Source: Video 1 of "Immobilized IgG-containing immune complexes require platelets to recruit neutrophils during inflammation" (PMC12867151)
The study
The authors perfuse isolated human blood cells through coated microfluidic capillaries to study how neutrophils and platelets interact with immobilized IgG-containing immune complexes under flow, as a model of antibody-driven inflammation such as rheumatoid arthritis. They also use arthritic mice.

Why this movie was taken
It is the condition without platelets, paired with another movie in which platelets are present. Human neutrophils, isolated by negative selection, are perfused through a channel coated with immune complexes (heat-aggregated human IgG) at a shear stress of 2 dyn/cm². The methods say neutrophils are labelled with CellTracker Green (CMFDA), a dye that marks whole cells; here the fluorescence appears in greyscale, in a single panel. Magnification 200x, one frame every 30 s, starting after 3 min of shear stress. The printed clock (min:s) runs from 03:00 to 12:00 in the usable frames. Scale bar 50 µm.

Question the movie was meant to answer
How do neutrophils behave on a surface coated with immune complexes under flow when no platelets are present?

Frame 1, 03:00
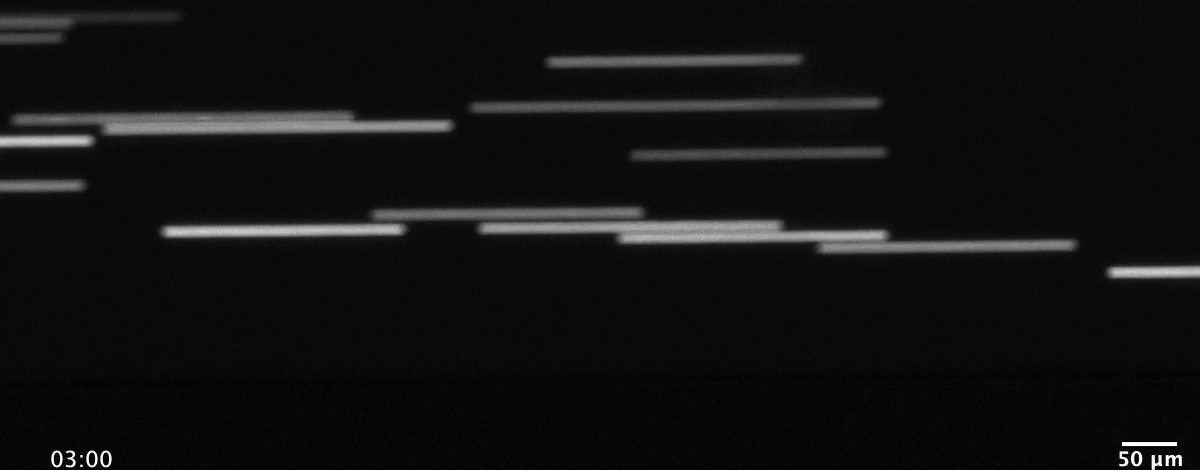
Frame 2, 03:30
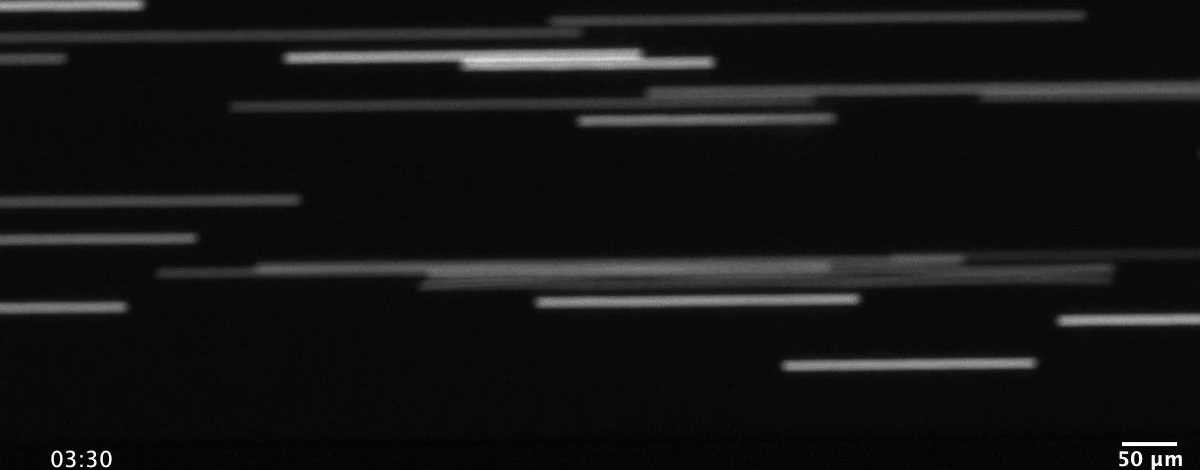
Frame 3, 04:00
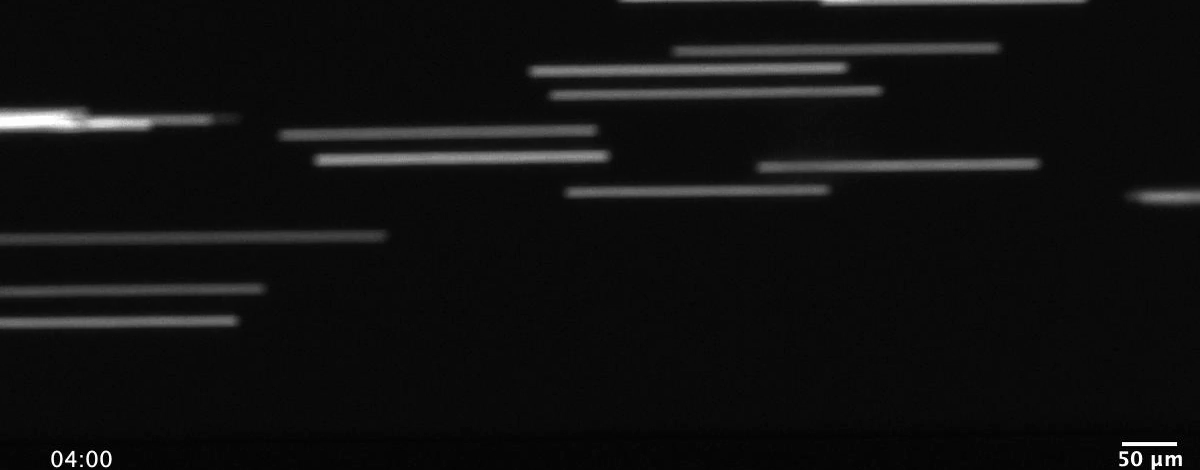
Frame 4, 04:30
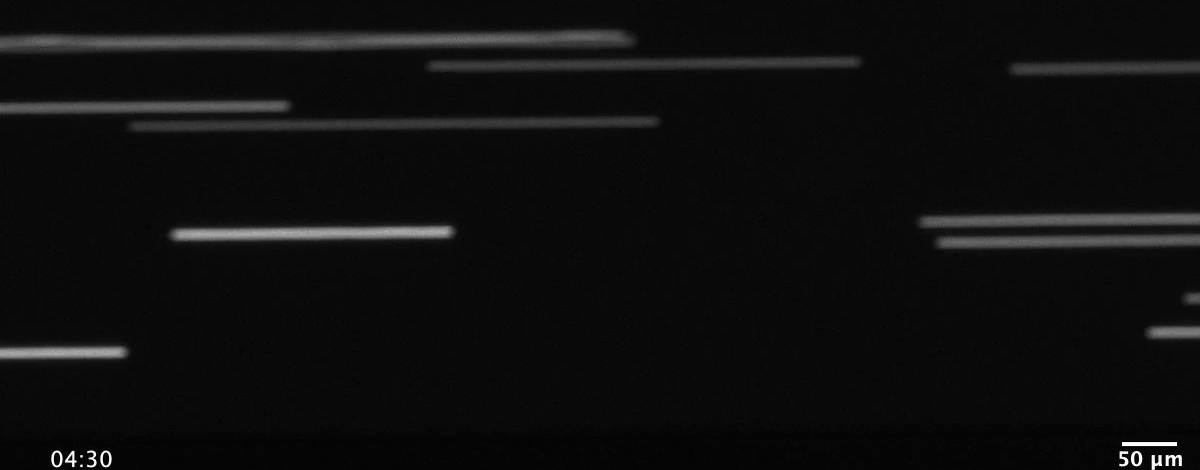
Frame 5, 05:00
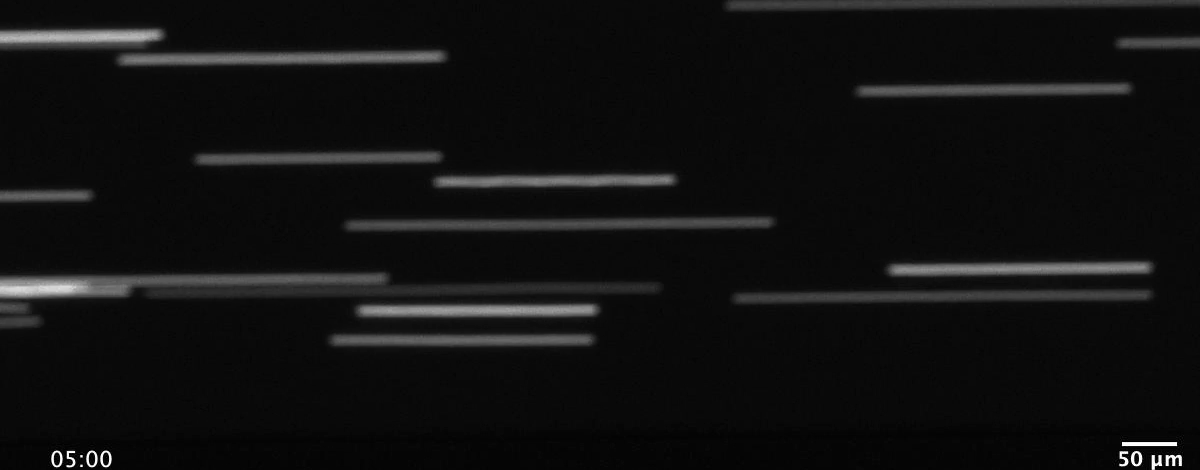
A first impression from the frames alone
Tumbling rhythm suggests that even the 'near-wall' neutrophils may ride several micrometres above the immune complexes. Frames: crossings or bright nodes repeat at about 30% of track length in the woven groups (07:30, 10:00), about 45% in the noded slow cell (08:30), and roughly a quarter in a beaded single cell (11:30). Established: free particles in shear rotate at a rate set by shear rate and shape, so the rhythm can act as a clock. Inference: if the crossings are half turns of a doublet and the 08:30 nodes full turns of a near-sphere, shear rate times exposure is about 26–27. Dividing track length by this gives an effective height of about 8–9 µm for the 225 µm cells, about 5.5–6 µm for the 145 and 165 µm cells, and about 19 µm for the woven doublet. A neutrophil about 9 µm wide drifting at 8–9 µm leaves a gap of a few micrometres, too wide for microvilli to bridge. A cell almost touching the floor should leave a track well below 145 µm. The shared minimum may therefore mark a lift or settling limit, not failed FcγR bonding, and the paired movie would then also compare how often cells reach the surface.

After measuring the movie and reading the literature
Passing neutrophils may not touch the surface
A few of the neutrophils passing without platelets leave beaded or woven streaks that look like tumbling, and this hints, without proof or calibration, that some travel a few micrometres above the antibody coating, so failing to stick could partly be failing to touch.

A noise control came out against part of this finding. Smooth random profiles put through the same periodicity test pass it 35-54% of the time and show about 2.1-2.3 repeats per streak, the very count that had looked like a shared tumbling clock. That agreement is therefore not evidence. The tests that would settle height (exposure time, channel height, calibration, a P-selectin surface) cannot be run from these files.

What remains is smaller. Without platelets, neutrophils cross the immune-complex surface as streaks, each the path of one cell in one exposure. Three of 59 clean streaks carry three or four nearly even beads, for instance 65, 65 and 64 µm apart at 11:30. Two more repeat strongly, at 08:30 and 09:00, and a woven group at 07:30 pinches every 30% of its length. Streaks in the same frame do not share a pattern (84 pairs, mean r 0.01), so lamp flicker is unlikely. Tumbling is the natural explanation for these five cells.

Height is an inference. A tumbling cell's travel per turn depends mainly on its height. If the longer, alternating repeat is one turn, the five cells ride about 3-9 µm above the floor, and the 08:30 cell about 3 µm. If each bead is one turn, three of them could be within a micrometre. The longer repeat correlates better in six of six cells examined, but narrowly in three, and the noise control favours that lag. Streaks of at least 755 µm fit neither scale well in a 70 µm channel, a dimension borrowed from another paper. Faster rotation, as published for beads near a wall, would raise the heights. Only one of the five cells is in the main 210-250 µm class of 28, so a height for that class rests on one cell.

Whether cells fail to touch or touch and fail to bond is untested. One cell arrests and stays from 12:00 to 15:00. With platelets 72 bright objects are attached at 03:00, but platelets and captured cells stand above the floor.

The paper plots covered area, near zero without platelets (Figs. 1D, 3E, S1B), and not cell height; its dilute red-cell control (S1C) bears weakly on wall access. The nearest opened paper, PMC4968475, already reads near-wall motion from translation and rotation, and PMC4208634 argues from simulation that leukocytes may miss the wall. What is left as new is an uncalibrated application here: a reasonable caution, not a demonstrated lift limit.

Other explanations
1. Cells touch but do not bond (authors' reading), or both. For: with platelets 72 bright objects (cells or clusters) are attached at 03:00; complexes hold neutrophils at 0.5 dyn/cm²; 1 cell here arrests by 12:00 and stays to 15:00; a streak records only cells that did not bind. Against: platelets raise the surface and captured cells catch others; low shear also gives more time to settle. 50% as sole cause.
2. Each bead is a full turn: several cells within a micrometre of the floor. For: better with the 755 µm streaks; equal node brightness at 08:30; the noise control weakens the longer repeat. Against: unequal bead heights, spacing or off-axis position in 6 of 6 cells. 30%.
3. Weak rhythms are noise. Likely for most of the 12 hits; not for the evenly spaced beads.
4. Lamp flicker: under 3% (84 same-frame pairs, mean r 0.010). A fixed blemish near x 800 explains some single dips.
5. Incomplete settling in a fast shallow channel. For: no settling data. Against: lengths crowd at one value. 25%.
6. Side wall slows short streaks: likely for the 136 µm streak at y about 399, about 20% for those of 147 and 163 µm.

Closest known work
PMC4968475 (opened), nearest: measures translation and rotation of free 10 µm beads near a wall; rotation 1.49 times classical theory; cites Tissot 1992 on 12 µm lymphoid-line cells, gap 1.4 µm, 7.07 µm/s, 0.78 rad/s. Same: near-wall motion read from translation and rotation. Different: video, low shear, no neutrophils or complexes. 
PMC4208634 (opened): simulated leukocytes rarely come within a microvillus length (0.53 µm) of the wall at arteriole shear; nearly rigid cells come much closer. Different: red cells present, 330-670 per second.
PMC6265255 (opened): Jurkat cells with FcγRIIA bind complexes at 1 dyn/cm² without platelets; human neutrophils tested on complex-coated endothelium at that shear. Contact can occur in other chambers.
PMC11280353 (opened): BioFlux channel modelled as 400 by 70 µm.
Left as new: only this application, uncalibrated, to neutrophils over immune complexes. Tissot 1992 and Goldman not opened.

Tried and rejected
Shared turn count of about 2.1 as evidence: withdrawn, random profiles give 2.1-2.3. My earlier statement that the 08:30 and 10:00 cells cannot be near the floor: withdrawn; the 08:30 nodes are nearly equal in summed brightness and the 10:00 cell has one interval. Sine-fit counts not used. Streak width as height gauge: no trend, 10.5-10.8 px. Movie 2 subtraction breaks streaks at attached cells, so no length distribution claimed. Published cell ratio (travel per turn 7.7 times height) gives gaps of 2-12 µm, showing calibration spread. Frames 21-25 hold few cells. Exact plate height not found.

